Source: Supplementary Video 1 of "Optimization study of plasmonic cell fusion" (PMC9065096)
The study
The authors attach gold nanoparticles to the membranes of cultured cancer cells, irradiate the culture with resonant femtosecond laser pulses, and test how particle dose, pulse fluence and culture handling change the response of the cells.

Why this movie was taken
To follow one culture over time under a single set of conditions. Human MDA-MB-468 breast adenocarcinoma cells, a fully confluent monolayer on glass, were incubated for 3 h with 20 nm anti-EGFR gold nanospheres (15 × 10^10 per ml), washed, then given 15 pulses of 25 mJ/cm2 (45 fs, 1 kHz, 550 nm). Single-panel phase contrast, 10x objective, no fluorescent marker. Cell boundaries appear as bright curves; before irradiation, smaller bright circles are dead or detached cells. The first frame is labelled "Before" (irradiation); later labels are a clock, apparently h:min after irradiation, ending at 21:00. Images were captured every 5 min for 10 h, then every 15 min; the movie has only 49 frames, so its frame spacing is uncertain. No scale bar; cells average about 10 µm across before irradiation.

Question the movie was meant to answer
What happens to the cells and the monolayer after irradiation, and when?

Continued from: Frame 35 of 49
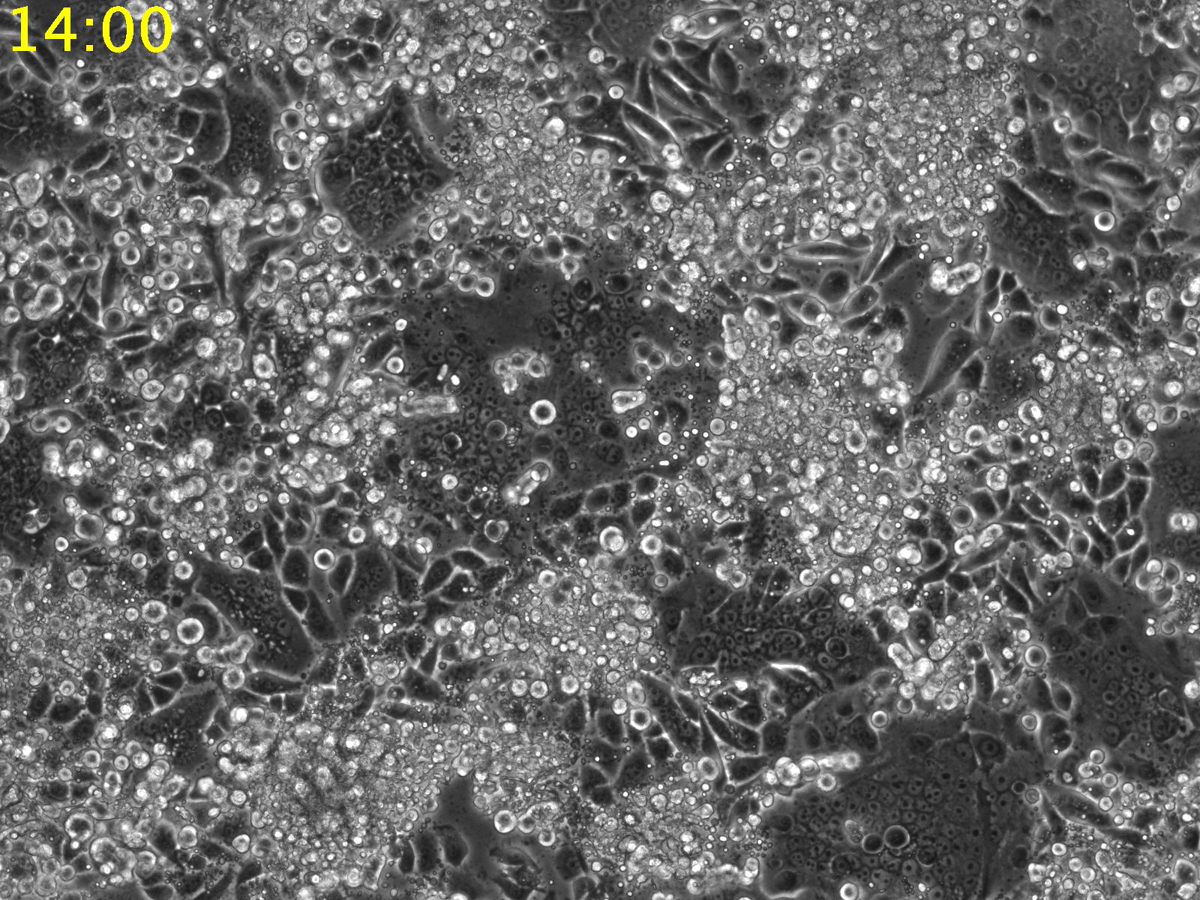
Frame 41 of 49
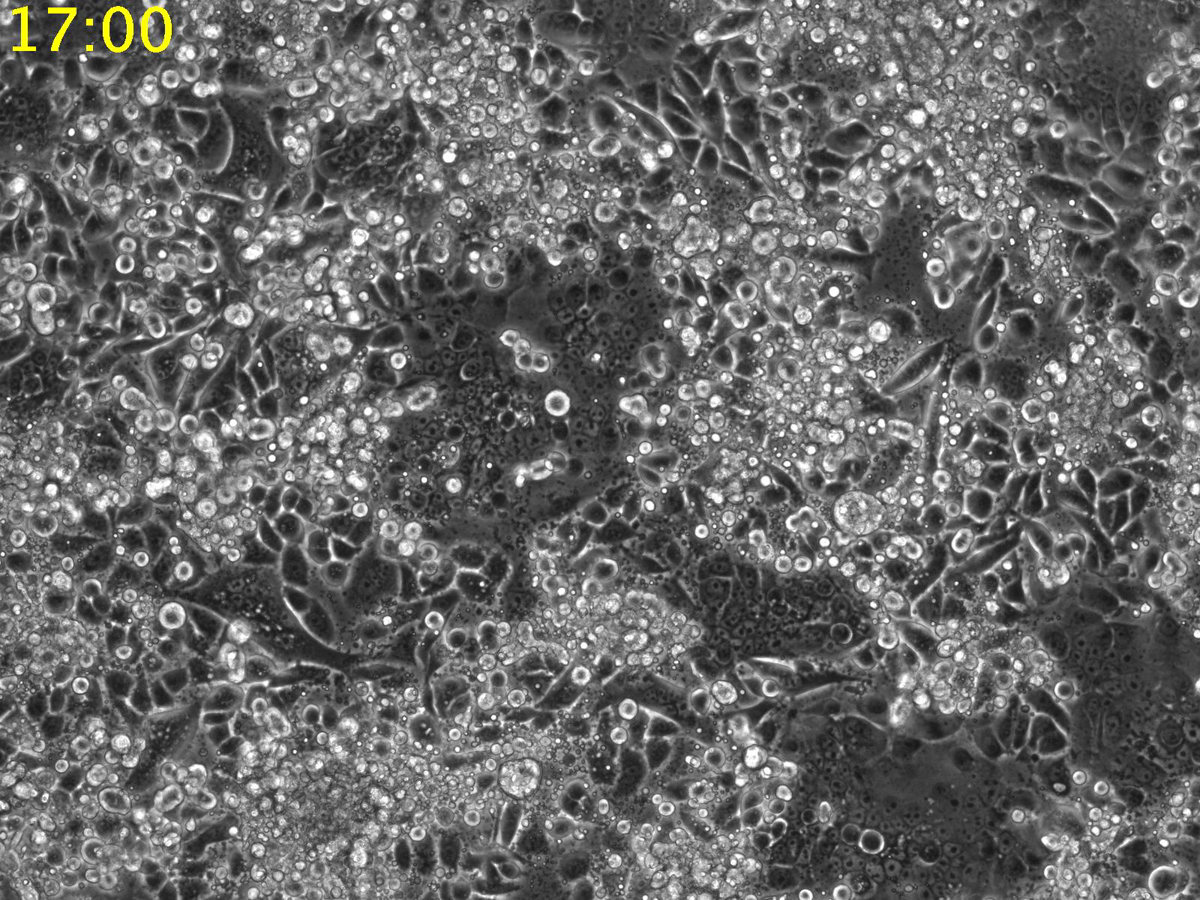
The culture is shifting from syncytial collapse to reoccupation of the vacated glass by surviving unfused cells. The late losses come mostly in the first hour. The smooth wedge below the dead left member of the lower pair is almost gone by 14:30, so its protection was brief; it could have been a lagging part of the same unit. By 15:00 a flat syncytium bordering the remains of the long one has broken into granules, and another at the margin on the side richest in round bodies has turned granular.

Elongated cells then spread and interlock among the debris on that side, and small polygonal islands appear where the wedge had been. Migration and spreading of survivors probably explain this better than division, which I cannot identify here, although clearing debris could also expose cells already present.

The left central syncytium and the right member of the lower pair remain attached. The latter now has a smooth zone with few dark spots, suggesting its nuclei and organelles have been displaced. The upper syncytium above the central one shrinks and wrinkles gradually without blebbing, probably losing adhesion or yielding space to neighbours.

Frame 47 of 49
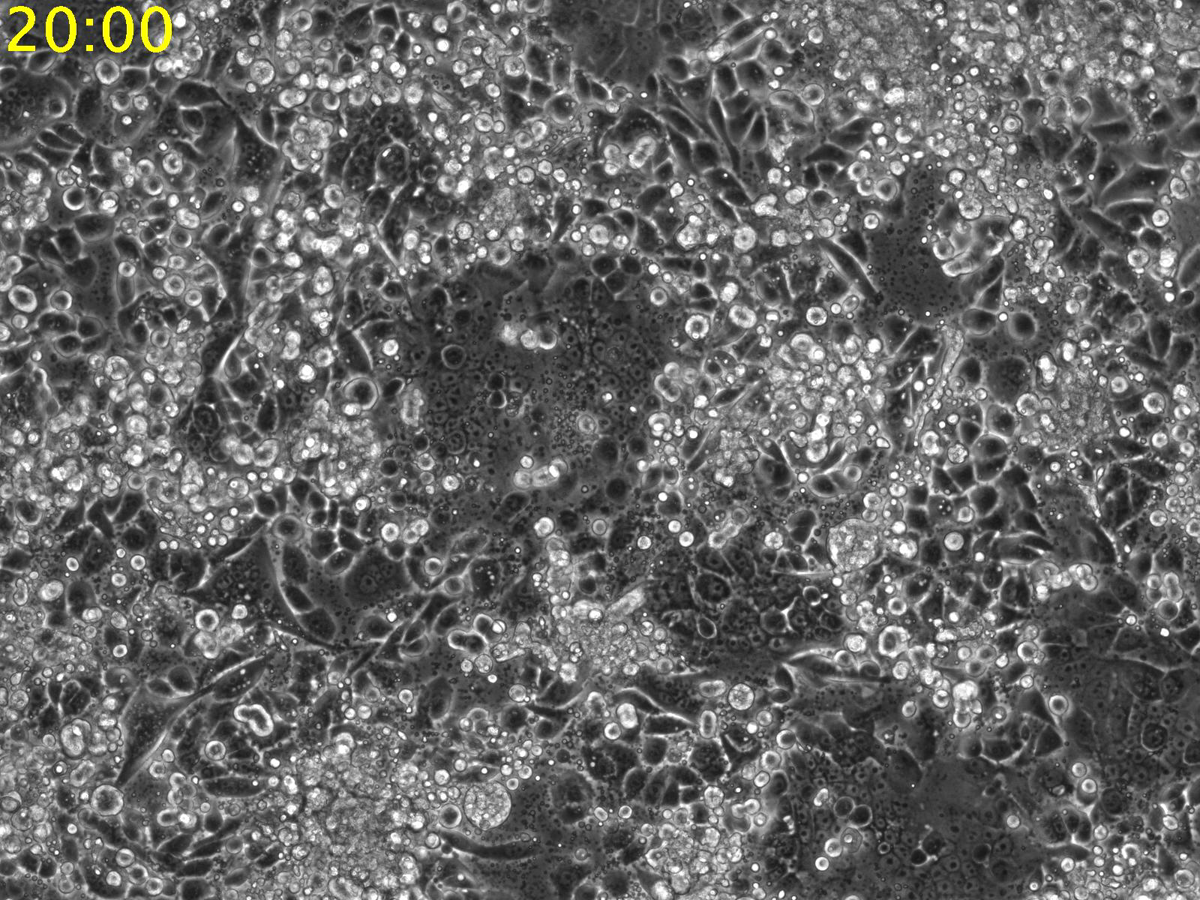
Whole-unit death has become rare but has not ended. The syncytium in the corner of the field beyond the dead long one stays flat through 19:30, while slender cells crowd its edge; by 20:00 its place is filled with refractile granules and blebs. This late collapse, about 11 h after the first, suggests that surviving syncytia carry damage of very different severity, or that a later stress such as crowding or debris tipped this one over.

Elsewhere, survivors are repaving the vacated glass. Elongated cells on the side richest in round bodies broaden and interlock through the debris. Near the lower margin, flat cytoplasm spreads where fragments had lain, probably by lamellipodial crawling, although detaching debris may also expose it.

The compact granular patch between the central syncytium and the remaining member of the lower pair changes too. Faint borders are already present at 17:00; from 18:30 they brighten and branch, marking out polygonal compartments, and remain in altered form at 20:00. Actomyosin furrows could be partitioning shared cytoplasm, but unfused cells moving over or under it are probably a simpler explanation. Without a membrane marker, this is not evidence that fusion reverses.

The left central syncytium stays attached. Angular cells along the upper edge of the lower syncytium encroach on its smooth zone, probably by crawling over or displacing its margin.

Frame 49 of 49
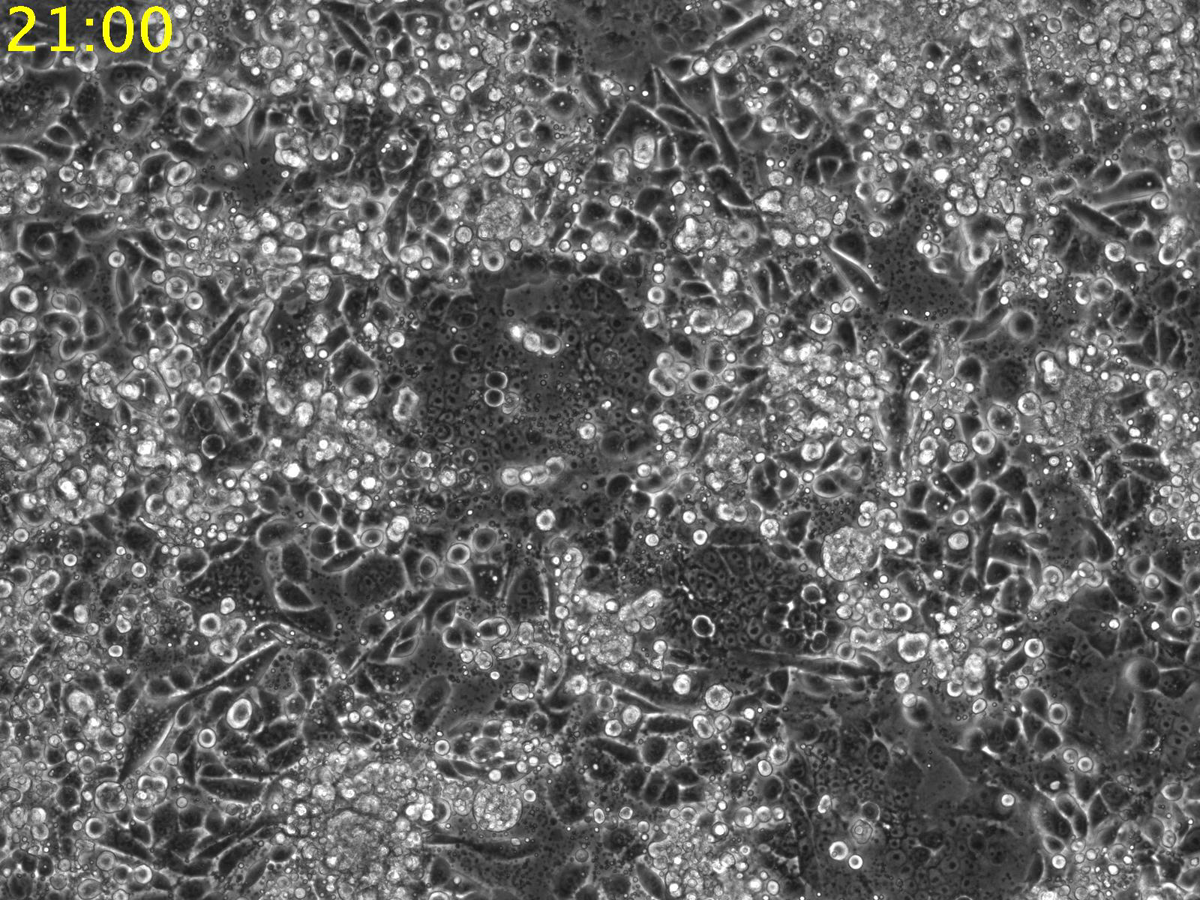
The culture ends as a mosaic of a few living syncytia, surviving unfused cells and the remains of dead ones, and losses continue to the end. On the side richest in round bodies, a dark, granule-rich unit several cells wide, probably a small syncytium, is still spread at 20:00; by 20:30 it has contracted into one refractile rounded mass and left a smooth bare patch. At 21:00 the mass sits off the patch, with fine radial streaks behind it that may be retraction fibres. It does not break into blebs in this hour, so loss of adhesion with strong cortical contraction probably comes before any fragmentation here. Elongated cells keep shifting among the debris around it.

The compact granular patch loses most of its polygonal borders by 20:30, keeping a few bright-outlined compartments at one side, and looks again like a continuous sheet packed with small rings and spots, probably nuclei and granules. Such reversal weakens the idea of furrows partitioning the cytoplasm; cells passing over it, or transient membrane folds, fit better.

The left central syncytium still adheres, with a smooth, probably lamellar upper margin, and the lower one keeps its smooth zone. Fusion is therefore compatible with at least 21 h of attachment, though long-term viability and division remain untested.

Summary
A confluent sheet of MDA-MB-468 cells carries anti-EGFR gold nanospheres, which should concentrate pulse damage at apposed plasma membranes; in related work on this line, anti-EGFR gold with femtosecond pulses opened the membrane to dextran (PMC7382507). Separate cell borders persist at 0:10 but are lost across many patches by 0:30. The resulting broad sheets, studded with probable nuclei, are best read as syncytia formed when membrane pores joined and widened. By 3:00 most fusion is over and the syncytia have smooth outlines, with unfused cells squeezed between them. Nuclei and granules begin to crowd inward in several syncytia by 3:00 and clearly do so by 6:00, probably through microtubule motors, leaving smoother margins.

From 8:30–9:00 syncytia begin to collapse into blebs and granules, mostly one unit at a time and often within 30 min, though one first withdraws a lobe. Most collapses fall between 9:00 and 15:00. Unfused cells then elongate and spread among the debris, probably by lamellipodial crawling. Losses become rare but do not stop: one syncytium breaks up by 20:00 and a probable small one rounds up by 20:30. A few syncytia remain attached at 21:00 beside surviving unfused cells.

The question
The movie answers the question clearly for the visible sequence and only partly for its causes. Borders vanish and syncytia appear by 0:30 (frame 7), consolidate by 3:00 (frame 13) and reorganise internally by 6:00 (frame 19). Many collapse between about 8:30 and 15:00 (frames 25–37), with late losses at 20:00 and 20:30 (frames 47–48), while unfused cells and a few syncytia persist to 21:00 (frame 49). The monolayer therefore becomes a mosaic rather than detaching together.

Phase contrast cannot prove cytoplasmic mixing, the mode of death or the viability of survivors. Without an unirradiated or particle-free control here, the movie cannot assign these changes to the particle–pulse combination.

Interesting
1. Syncytia mostly die as units, while a touching neighbour can survive (frame 31). A lethal change may spread through shared cytoplasm and stop at a plasma membrane. One syncytium, however, lost a lobe about 30 min before the rest (frame 25), so failure can start locally. I am fairly confident of the pattern but unsure of the mechanism. Calcium, ATP and caspase reporters with a membrane-integrity dye, plus caspase inhibition, would test it.

2. Nuclei and granules gather centrally in several syncytia, starting by 3:00 and clear by 6:00 (frames 13–19). Microtubule motors may treat the fused mass as one cell. Clustering is moderately certain, its cause speculative. Labelled nuclei and microtubules, with nocodazole or dynein inhibition, would test it.

3. Unfused strip cells narrow beside syncytia, then broaden when one retracts (frames 26–28). Syncytia may confine neighbours, and their death may free space for spreading. I am moderately confident of the link, though debris movement could expose cells already there. Cell tracking with a membrane label, traction microscopy and laser ablation of one syncytium would test it, and a division marker would separate spreading from proliferation.

